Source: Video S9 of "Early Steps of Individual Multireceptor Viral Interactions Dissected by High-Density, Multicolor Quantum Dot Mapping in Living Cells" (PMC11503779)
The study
The authors image single virus-like particles (VLPs) together with three proteins on the membrane of living immature dendritic cells, grown from monocytes of healthy human donors, to study the early steps of virus-receptor interaction.

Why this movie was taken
It is one of a set of examples used to sort VLPs by their behaviour at the membrane. It is a map of computed positions, not a raw image: each dot is a localization of a quantum dot on DC-SIGN (yellow), CD44 (magenta) or Gal-9 (cyan, added recombinant protein), or of a GFP-labelled VLP (green). The VLP type (HIV-1 or SARS-CoV-2) is not stated. Single panel, basal membrane, TIRF, 37 °C, recorded at 30 Hz for 90 s. Each frame accumulates localizations over the 2 s window printed at the top; windows appear to overlap. Scale bar 1 µm.

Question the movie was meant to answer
When is the VLP detected at the membrane during the recording, and where are the three proteins relative to it?

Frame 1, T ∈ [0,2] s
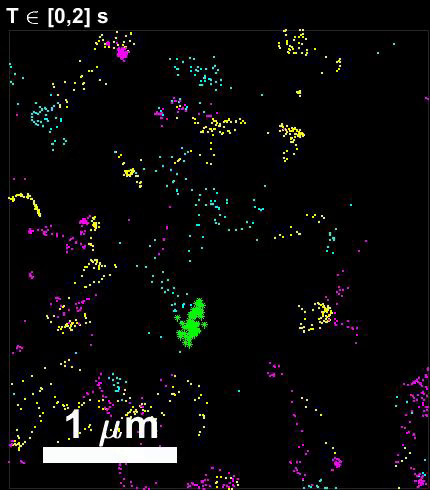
A virus-like particle (VLP) is already at the basal membrane of an immature dendritic cell as recording starts. These cells sample their surroundings for pathogens. DC-SIGN, a tetrameric lectin, binds mannose-rich glycans on viral envelope proteins and can lead to internalization. CD44, a hyaluronan-binding glycoprotein, can couple to cortical actin and so help restrict the diffusion of its neighbours. Gal-9, a secreted lectin with two sugar-binding domains, can crosslink surface glycoproteins. The experiment asks when the VLP is present and which of these partners come near it.

In these first two seconds the VLP's localizations stay within roughly 0.2 by 0.4 µm, so it is probably held rather than freely diffusing, although it jiggles or drifts inside that patch. Gal-9 is the nearest partner: its scattered positions form a loose path reaching the particle's edge, as a mobile molecule would leave, while the closest DC-SIGN and CD44 positions lie a few hundred nanometres away. Elsewhere all three proteins show both compact patches, suggesting confinement, and extended tracks, suggesting movement. DC-SIGN and CD44 often share neighbourhoods. Because quantum dots probably tag only some of each protein, unlabelled receptors could already be holding the VLP, and proximity alone does not show binding.

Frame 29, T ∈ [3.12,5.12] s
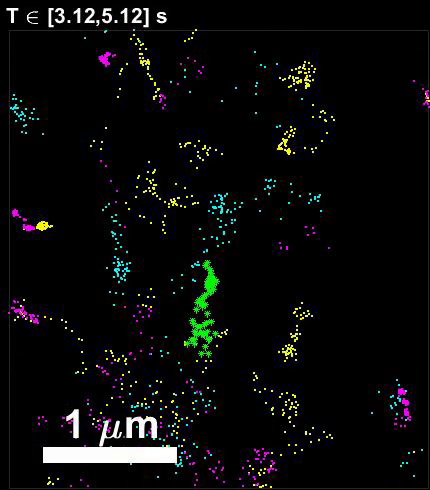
The VLP's hold on the membrane loosens. For the first few seconds it stays in its original patch, then its positions spread there and extend away to a new dense spot about 0.35 µm off. The positions accumulate in sequence, so one particle probably moved and paused again rather than a second one landing. That suggests a few weak, reversible glycan-lectin contacts, although drift of the receptor-bound complex would look similar.

Gal-9 had left positions just ahead of the particle before it moved, and some now lie beside the new stop, within about 0.1 µm. A few DC-SIGN positions touch the edge of the old patch, while CD44 stays roughly 0.2 µm away. These brief neighbours could be partners or passers-by.

Farther from the VLP, one DC-SIGN shrinks from a curved track to a tight spot and remains next to a confined CD44, which fits CD44 restraining DC-SIGN, but does not prove it.

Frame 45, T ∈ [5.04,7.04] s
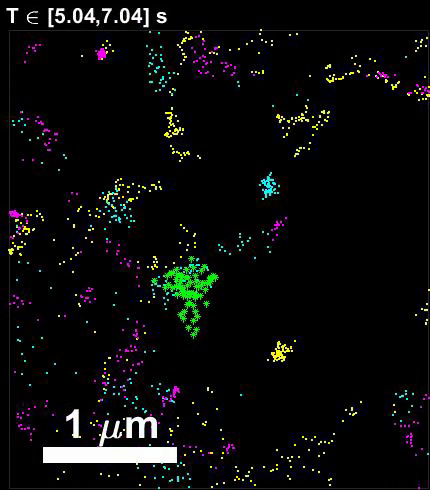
The VLP does not settle at its second stop. It pauses there until about 5 s, then makes a loose excursion back toward its old patch and returns to explore a broader area beside the stop. Its positions now span about 0.5 by 0.6 µm, so it is probably still tethered but by a looser or more mobile attachment, such as a changing set of weak glycan-lectin bonds.

Gal-9 left an arc of positions beside the stop before the VLP spread into that area, and the two sets now intermingle. That makes a Gal-9 encounter more plausible, although they shared the area in sequence and did not clearly move together. A few DC-SIGN and CD44 positions lie roughly 0.1 µm from the VLP's track.

The tight DC-SIGN next to CD44 spreads out again while that CD44 stays compact, so any restraint was transient. Another DC-SIGN tightens with no labelled CD44 nearby, so CD44 may not be required, though unlabelled CD44 could be there.

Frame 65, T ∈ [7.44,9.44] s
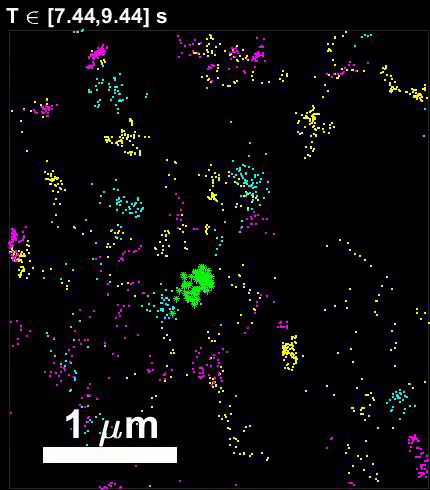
The VLP regains a firmer hold on the membrane. Its excursion toward the old patch ends by about 6 s, and from about 7 s most positions fall within roughly 0.3 µm, densest on one side. Probably more bonds now engage, or a less mobile receptor or the cortex holds it. It still moves, so it is not fully immobilized.

Gal-9, previously intermingled with the VLP, now lingers in a loose patch beside it. Between about 8.5 and 9 s a few VLP positions reach into that patch, so a repeat contact is plausible, though most of the VLP's time is spent apart from this labelled Gal-9. DC-SIGN passes along the opposite edge earlier, but its nearest positions end up about 0.2 µm away. CD44 gathers roughly 0.4 µm away, too far to show a direct hold.

Elsewhere, a compact Gal-9 spreads out, while the isolated tight DC-SIGN begins loosening before a labelled CD44 appears beside it, so that CD44's arrival did not trigger the loosening.

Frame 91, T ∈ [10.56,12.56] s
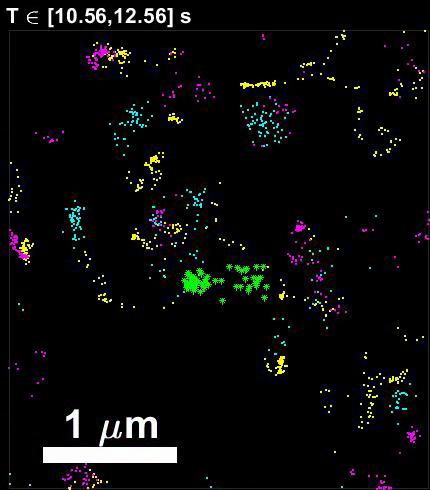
The VLP's firmer hold lasts a few seconds, then gives way again. The particle tightens to a patch of about 0.25 µm until roughly 11.4 s, then moves about 0.4 µm into a looser area, leaving only a few positions on the way. One particle probably switched from held to mobile, as it did at about 4 s, as if its few bonds rarely stay closed together for long.

The loose Gal-9 patch beside the VLP thins out before the VLP moves, so that labelled Gal-9 was not needed for the tight hold. Other Gal-9 positions brush the VLP's opposite edge meanwhile. A DC-SIGN had lingered near the new area about a second earlier, and another now sits about 0.1 µm beyond its far side, with CD44 roughly 0.2 µm away. The VLP may be entering a region richer in receptors, but capture is not shown.

The isolated DC-SIGN tightens again and stays compact after its CD44 neighbour leaves, so the restraint does not need continuous contact with labelled CD44.

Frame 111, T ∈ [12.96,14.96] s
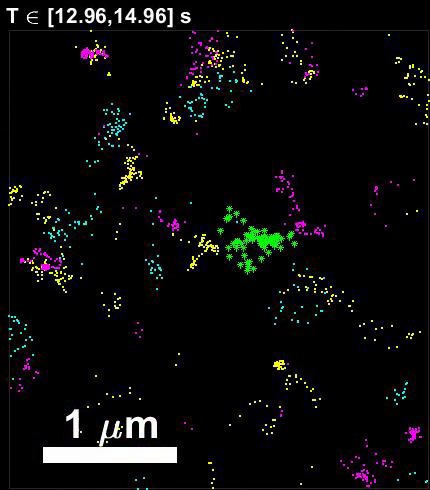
The VLP stays mobile, then begins to concentrate again elsewhere, so the receptor-rich region did not hold it for long. It leaves that area around 13 s, ranges about 0.4 µm away by about 13.8 s, then turns toward a CD44 that had been compact for more than two seconds. By the end most positions lie in a streak about 0.3 µm long, with strays reaching within 0.1 µm of that CD44. The slower, wandering path probably means rolling over weak, short-lived bonds or drifting with a mobile receptor.

CD44 starts to spread into a track at about 14.2–14.7 s, as the VLP nears, so it looks less like a fixed anchor. The order is too close to show that either affects the other. DC-SIGN enters the VLP's earlier territory only after the particle has left, then lingers about 0.1 µm from its outer positions but over 0.3 µm from the densest ones. Labelled Gal-9 is almost absent beside the VLP, so it is probably not needed for this renewed slowing.

Far from the VLP, near one border, a CD44 and a DC-SIGN that have been neighbours since about 5 s, usually within 0.2 µm, both drift about 0.3 µm the same way between roughly 11 and 14 s. That suggests they are coupled, by a complex or a shared patch of membrane.

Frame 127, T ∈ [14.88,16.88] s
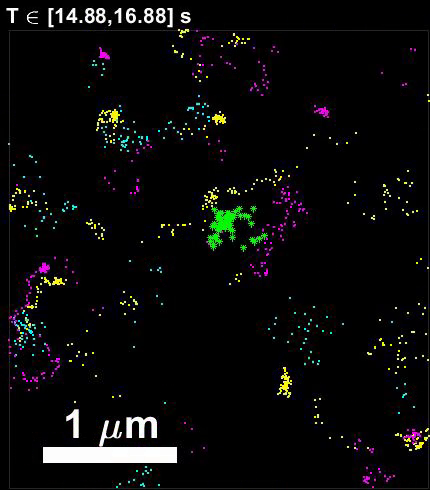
The VLP gives up its slower streak at about 15 s and is held again about 0.4 µm away, so this is another cycle of release and recapture. It loops toward the spot where DC-SIGN had lingered, reaches its edge at about 15.5–15.9 s, and then concentrates within about 0.2 µm. A new set of weak bonds probably closes there.

DC-SIGN had mostly left that spot roughly a second earlier. Its positions then appear on the other side, within about 0.05–0.1 µm of the VLP, as the particle slows. Few are added there after about 16.1 s, and a DC-SIGN track runs away while the VLP stays tight. A brief contact could have helped capture it, but this labelled DC-SIGN is not needed to keep it held. CD44 crosses the abandoned streak only after the VLP has gone, which argues against the two travelling together. Labelled Gal-9 is still absent beside the VLP.

Near the border, the neighbouring CD44 and DC-SIGN run about 0.5 µm along parallel paths between roughly 15.7 and 16.9 s, keeping about the same offset, and stop in a patch where Gal-9 already lies. Two independent molecules would rarely do this, so one complex or one moving membrane patch probably carries both, and Gal-9 may help catch it. Elsewhere, another DC-SIGN becomes compact against a different Gal-9 patch.

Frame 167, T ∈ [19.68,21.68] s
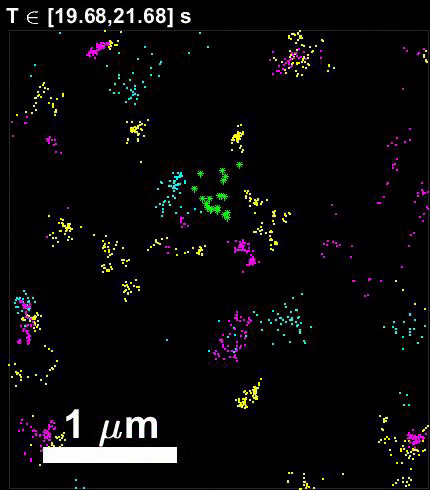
The VLP holds its new site for about three seconds, from roughly 16 to 19 s, and then detection falters. Its positions stay within about 0.2 µm, then become several-fold fewer and scatter over about 0.4 µm. It may be loosening and moving partly out of the thin TIRF-lit layer, either outward or with inward-bending membrane, but GFP bleaching or blinking would also thin and blur the positions, so internalization is not shown.

Labelled Gal-9 reaches the VLP's side only at about 18.5 s, so it did not make this hold. It then lingers roughly 0.1–0.15 µm away as detection falls, a sequence that does not establish cause. CD44 brushes the VLP's edge around 17–17.7 s and later concentrates about 0.25 µm off. DC-SIGN gathers about 0.15 µm away on the side opposite Gal-9.

Near the border, the CD44 and DC-SIGN that arrived together stay with Gal-9 through this interval, mostly within about 0.25 µm of one another, and shift with it by about 0.2 µm. Gal-9 is known to interact with and organize CD44 at the dendritic cell surface (PMC12456409), so a loose three-protein assembly is plausible, although a shared membrane trap would look alike. The other DC-SIGN that had become compact against Gal-9 soon separates from it, so such meetings do not always last.

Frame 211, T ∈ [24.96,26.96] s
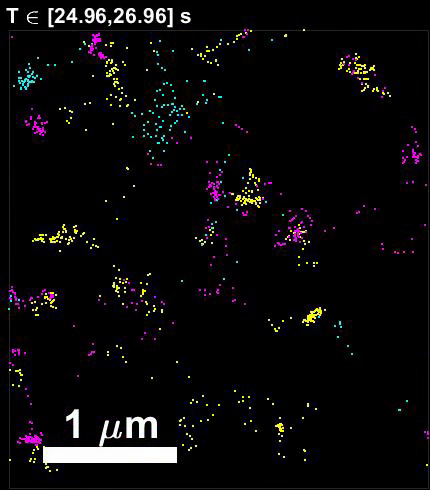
The VLP drops out of detection at the basal membrane, ending a stay of about 22 s. Its positions dwindle to a few and none appears after about 22.3 s, a gap already longer than 4.5 s and so more than a brief blink. One of the last lies about 0.6 µm from the rest, either a fast move by a poorly held particle or a false detection. Detachment, uptake out of the TIRF layer and GFP bleaching all remain possible. Bleaching is less likely, because another VLP in the same set of recordings stays detected to the end, but this particle may carry less GFP.

The partners rearrange afterward. The labelled Gal-9 beside the VLP stays compact as detection fades, then spreads into a track leading away, so it was not visibly carried off with the particle. DC-SIGN gathers within about 0.15 µm of the VLP's last main position, mixing with CD44. CD44 later concentrates inside the VLP's former territory, too late to have helped hold it.

Near the border, Gal-9 leaves the three-protein group at about 23–24 s, while CD44 and DC-SIGN stay together until about 25 s, so that pair does not need continued labelled Gal-9. Elsewhere, another DC-SIGN joins Gal-9, then tightens and stays compact as Gal-9 thins.

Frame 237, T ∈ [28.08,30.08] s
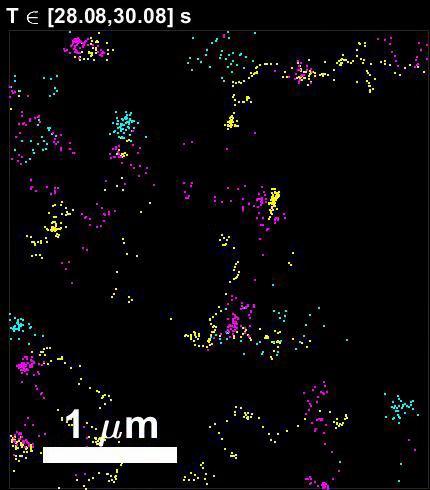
The VLP stays out of detection, now for almost 8 s, so bleaching, detachment and uptake all remain open. The three labelled proteins keep switching between roaming and confinement, so those switches do not need a detectable VLP.

A roaming Gal-9 drifts about 0.25 µm and becomes compact by about 28 s. CD44 and DC-SIGN gather beside it only afterward, so neither labelled protein was needed to confine it. Similarly, DC-SIGN shifts about 0.2 µm and tightens while a nearby CD44 spreads, and that CD44 ends up alongside it later. This weakens the idea that CD44 must arrive first to trap DC-SIGN.

Another DC-SIGN–CD44 pair overlaps at a site, then at one about 0.4 µm away, a possible joint move, though DC-SIGN also leaves a long track both ways. The DC-SIGN that had stayed tight after Gal-9 thinned now disperses. DC-SIGN, CD44 and Gal-9 then mix loosely nearby, with CD44 concentrating at the centre, perhaps in a shared, temporary confining zone.

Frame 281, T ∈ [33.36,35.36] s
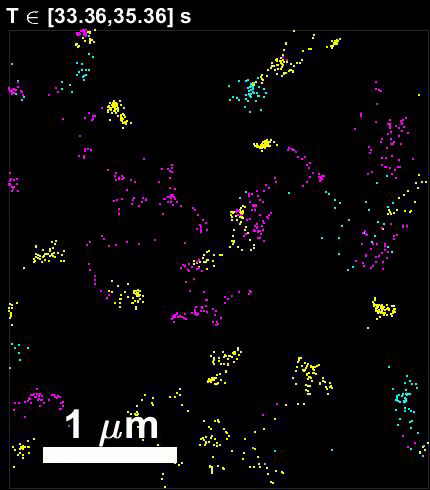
The VLP is still undetected, now for about 13 s, too long for ordinary blinking but still unable to separate bleaching, detachment and uptake. The receptors go on exchanging partners without it, and DC-SIGN's confinement again outlasts its labelled neighbours.

DC-SIGN joins the already compact Gal-9 at about 31–32 s. That Gal-9 disappears from the site by about 32.4 s and the CD44 beside it spreads into a track, yet DC-SIGN tightens into two adjoining spots there. Gal-9 could have helped capture it, but probably an unlabelled receptor, the cortex or a membrane domain holds it now.

A second DC-SIGN and CD44 meet about 0.4 µm from where a pair had lain, possibly a joint move. CD44 leaves within about a second and DC-SIGN becomes tighter, so lasting restraint by that labelled CD44 is unlikely.

The loose three-protein mixture disperses, supporting a temporary zone. Elsewhere Gal-9 condenses beside a DC-SIGN track and overlaps it for a few seconds before they largely separate, a brief encounter rather than a stable crosslink.

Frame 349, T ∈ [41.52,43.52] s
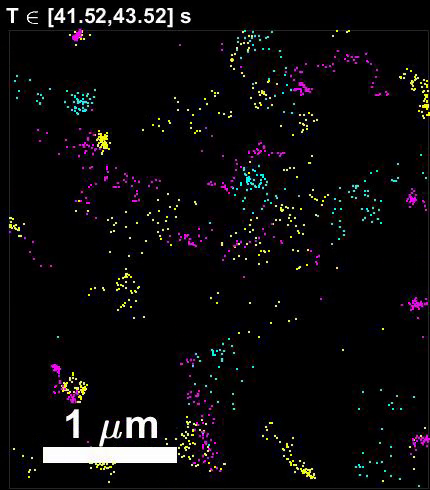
The VLP stays undetected, now for about 21 s, while the receptors without it reveal a clear joint move and a site that holds them in turn.

Near one border, CD44 and DC-SIGN enter along the same line of about 0.3–0.4 µm at roughly 36.2–36.9 s and pause side by side. Both then move another 0.4 µm along one route between about 37.8 and 38.8 s and settle at its end. They remain within about 0.2 µm for the following seconds and shift slightly together again at about 42–43 s. Repeated steps in the same direction at the same time make a shared complex, or one moving membrane domain, far more likely than two independent hops.

Elsewhere, the order seen earlier reverses: Gal-9 drifts to an already tight DC-SIGN, and the two overlap slightly farther on with CD44. Gal-9 then tightens while DC-SIGN loosens and leaves, as if a local trap outlasts its occupants, although glycan crosslinking could start such meetings. Likewise, a roaming CD44 becomes compact beside another DC-SIGN and stays compact after that partner spreads away. The DC-SIGN that had held as two adjoining spots disperses, so its trap was temporary too.

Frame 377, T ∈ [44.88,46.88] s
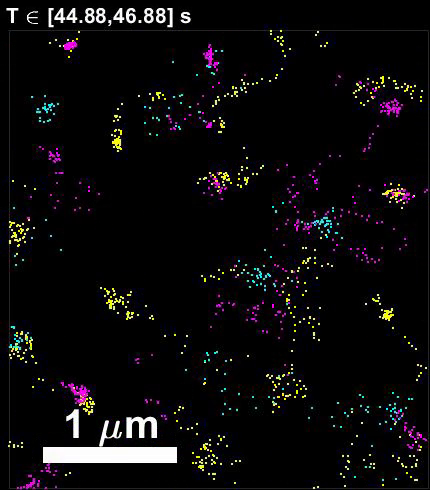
The VLP remains undetected, now for about 24 s, and the receptors show that meeting CD44 can end in very different ways. The pair that travelled together at 36–39 s is still together, mostly within about 0.1 µm and now for roughly ten seconds, so some DC-SIGN–CD44 associations last.

Near the opposite border of the field, a CD44 is already compact when DC-SIGN arrives at about 44 s. DC-SIGN then condenses on it and the two still overlap, the order expected if CD44 helps capture DC-SIGN, though a shared domain would look the same. Elsewhere, a CD44 runs along an arc of about 0.6 µm and meets a DC-SIGN. It then tightens while the DC-SIGN keeps roaming alongside, so a confined CD44 does not necessarily restrain its neighbour. A third DC-SIGN loosens briefly, then tightens again after its labelled CD44 has moved off.

The Gal-9 that had tightened as DC-SIGN left now mixes with CD44 and disperses, so its trap was also temporary. Another Gal-9 condenses from a roaming track and stays compact while CD44 spreads around it, which argues against a stable crosslink between those two labelled molecules.

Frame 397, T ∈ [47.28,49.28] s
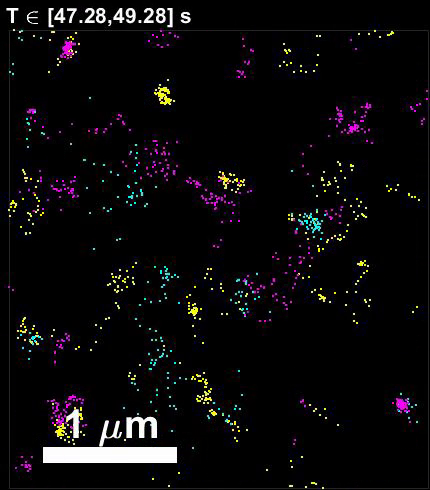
The VLP remains undetected, now for about 27 s, while the long-lived CD44–DC-SIGN pair makes another joint move. It is the pair that travelled at 36–39 s and it has stayed mostly within about 0.1 µm since about 42 s. Between roughly 47.4 and 47.9 s both molecules step about 0.2 µm in the same direction, within the same half second, and DC-SIGN is tight at the new site with CD44 beside it. A shared start, after more than ten seconds as neighbours, favours a loose complex or moving membrane domain over independent hops.

Near the opposite border, CD44 leaves the overlapping DC-SIGN by about 46 s, and DC-SIGN then loosens and thins. That order fits CD44 helping to hold it, though both could be escaping one trap. Against any general need for CD44, two other DC-SIGN become tight with no labelled CD44 overlapping them.

Elsewhere, CD44 drifts into a Gal-9 patch and condenses strongly as Gal-9 thins. Gal-9 binding to CD44's glycans could start this, but the labelled Gal-9 does not visibly condense with it.

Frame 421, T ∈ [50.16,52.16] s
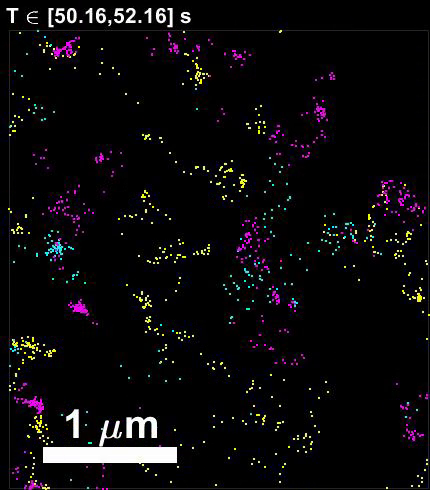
The VLP remains undetected, now for about 30 s. The long-lived pair stays together, now for some 15 s, while confinement changes hands within it. DC-SIGN is tight beside a looser CD44, then loosens as CD44 condenses by about 50 s. Both shift a little under 0.2 µm the same way at about 49 s and stay neighbours, mostly within 0.2 µm. That again favours a loose complex or moving membrane domain over chance, yet a confined CD44 does not tighten its companion.

Another CD44 runs about 0.35 µm and becomes compact with no labelled partner overlapping it. It stays so after a nearby DC-SIGN leaves, so the cortex or an unlabelled partner probably holds it. Similarly, Gal-9 condenses elsewhere before CD44 positions overlap it.

Other traps open. The strongly condensed CD44 beside sparse Gal-9 spreads into a track, and a compact Gal-9 disperses after DC-SIGN passes through it, so neither contact stabilizes the site. An isolated tight DC-SIGN hops about 0.3 µm, pauses, then loosens, resembling brief trapping between mobile steps.

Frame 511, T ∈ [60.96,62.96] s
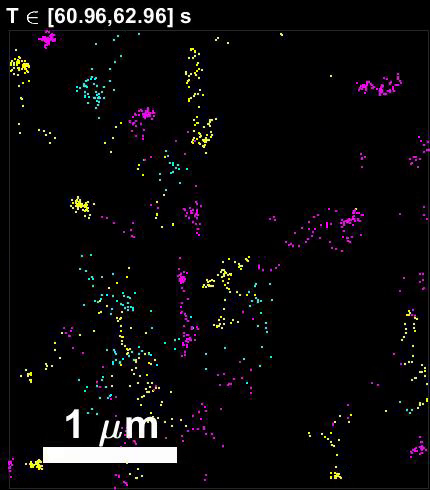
The VLP remains undetected, now for about 40 s, while DC-SIGN, CD44 and Gal-9 hold a clear but temporary meeting. A previously compact CD44 shifts about 0.35 µm to the edge of a DC-SIGN track by about 54 s. Gal-9 then leaves its own compact site, travels about 0.7 µm and joins them. At about 55.5–57.5 s, Gal-9 and DC-SIGN overlap tightly as CD44 stretches across the same spot. Gal-9's two sugar-binding domains could bridge such glycoproteins, but a shared membrane trap would also fit. CD44 largely leaves first, then Gal-9, and DC-SIGN loosens and spreads, so this is no lasting crosslink.

The long-lived CD44–DC-SIGN pair comes apart at about 54 s, when CD44 moves off by more than 0.5 µm while DC-SIGN stays. After roughly 17 s of travelling together, even this association proves reversible.

About 0.8 µm from the three-protein meeting, another DC-SIGN lies loosely beside CD44, then tightens as that CD44 moves off, so their contact may start confinement but is not needed to maintain it. A CD44 near a border stays compact for most of the interval, probably held by cortical actin or an unlabelled partner.

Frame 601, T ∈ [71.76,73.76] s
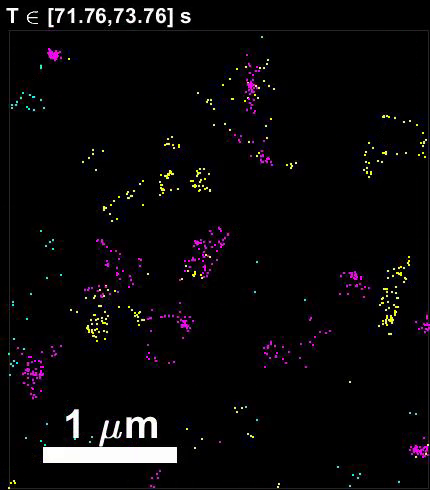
The VLP remains undetected, now for about 51 s, while DC-SIGN shows a trap that closes and opens without depending on its labelled neighbours. A roaming DC-SIGN condenses by about 65–68 s with only a loose Gal-9 roughly 0.25 µm away. It stays tight after that Gal-9 goes, and CD44 touches it only later, at about 68–70 s. CD44 then spreads, and DC-SIGN elongates and disperses by about 72 s, so CD44 contact neither starts nor prolongs this confinement.

Nearby, overlapping CD44 and DC-SIGN separate by about 0.3 µm, each becoming compact, then both loosen. A shared membrane region that tightens and relaxes could explain this better than a stable complex. Another CD44 condenses without a labelled partner for about 4 s before spreading.

Gal-9 condenses briefly against a DC-SIGN track at about 63–64 s, then becomes sparse across the field, perhaps by unbinding or diffusing away. The CD44 near one corner stays compact even as Gal-9 passes beside it, suggesting cortical anchoring.

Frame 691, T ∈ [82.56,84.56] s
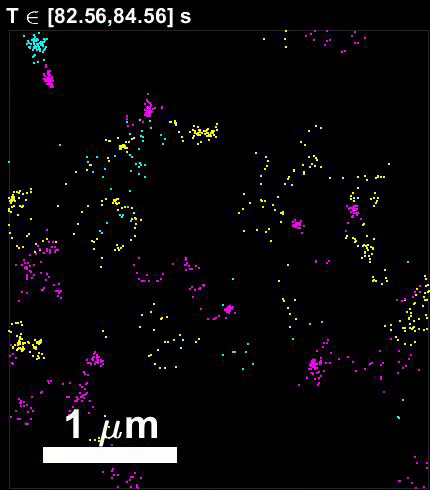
The VLP remains undetected, now for about 62 s, while DC-SIGN and CD44 again trade confinement. One DC-SIGN is already tight from about 76 s; a roaming CD44 spreads over it at about 79–81 s, then condenses roughly 0.25 µm away as DC-SIGN loosens and wanders around it. So CD44 neither starts this DC-SIGN's confinement nor prolongs it.

A second pair overlaps compactly for a few seconds. CD44 then spreads while DC-SIGN stays fairly tight, and they end about 0.45 µm apart, each compact, consistent with separate traps after a brief contact.

Gal-9 reappears in number. Loose Gal-9 overlaps the end of a DC-SIGN track, then shares looser territory with DC-SIGN about 0.8 µm away, perhaps a weakly linked journey, though independent molecules could give this.

The long-compact corner CD44 drifts about 0.2 µm without spreading, so my earlier "cortical anchoring" needs qualifying: its anchor, if cortical, is moving. DC-SIGN passes it, then Gal-9 condenses about 0.3 µm away, without visibly changing its confinement.

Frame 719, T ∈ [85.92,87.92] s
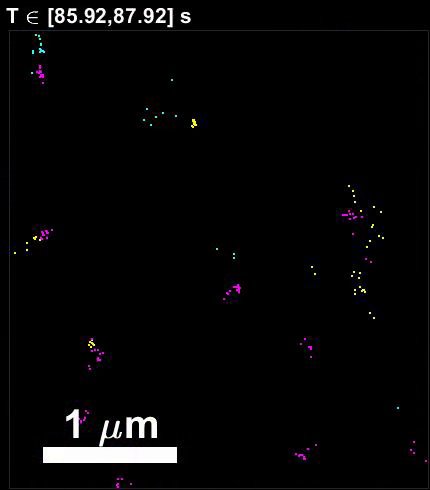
The recording ends with no further VLP detection, so the VLP was seen only during roughly the first 22 s. From about 86.2 s all three proteins appear to lose positions without gaining new ones, because the accumulation window outruns the data, so this emptying is not mass unbinding or uptake.

Before that, the possible DC-SIGN–Gal-9 journey gains support: both leave their shared loose territory and overlap about 0.4–0.5 µm away, beside a compact CD44. A weak glycan-mediated link could carry them together, but the link would be temporary. DC-SIGN then follows an arc of about 0.35 µm and becomes very tight at its end, while Gal-9 stays loose nearby and CD44 thins. Neither labelled partner overlaps this final trap, so the cortex or an unlabelled molecule probably holds DC-SIGN.

Elsewhere, DC-SIGN from a fading border patch probably joins CD44 about 0.5 µm away, and another DC-SIGN touches a condensing CD44. The data stop before showing whether either contact lasts.

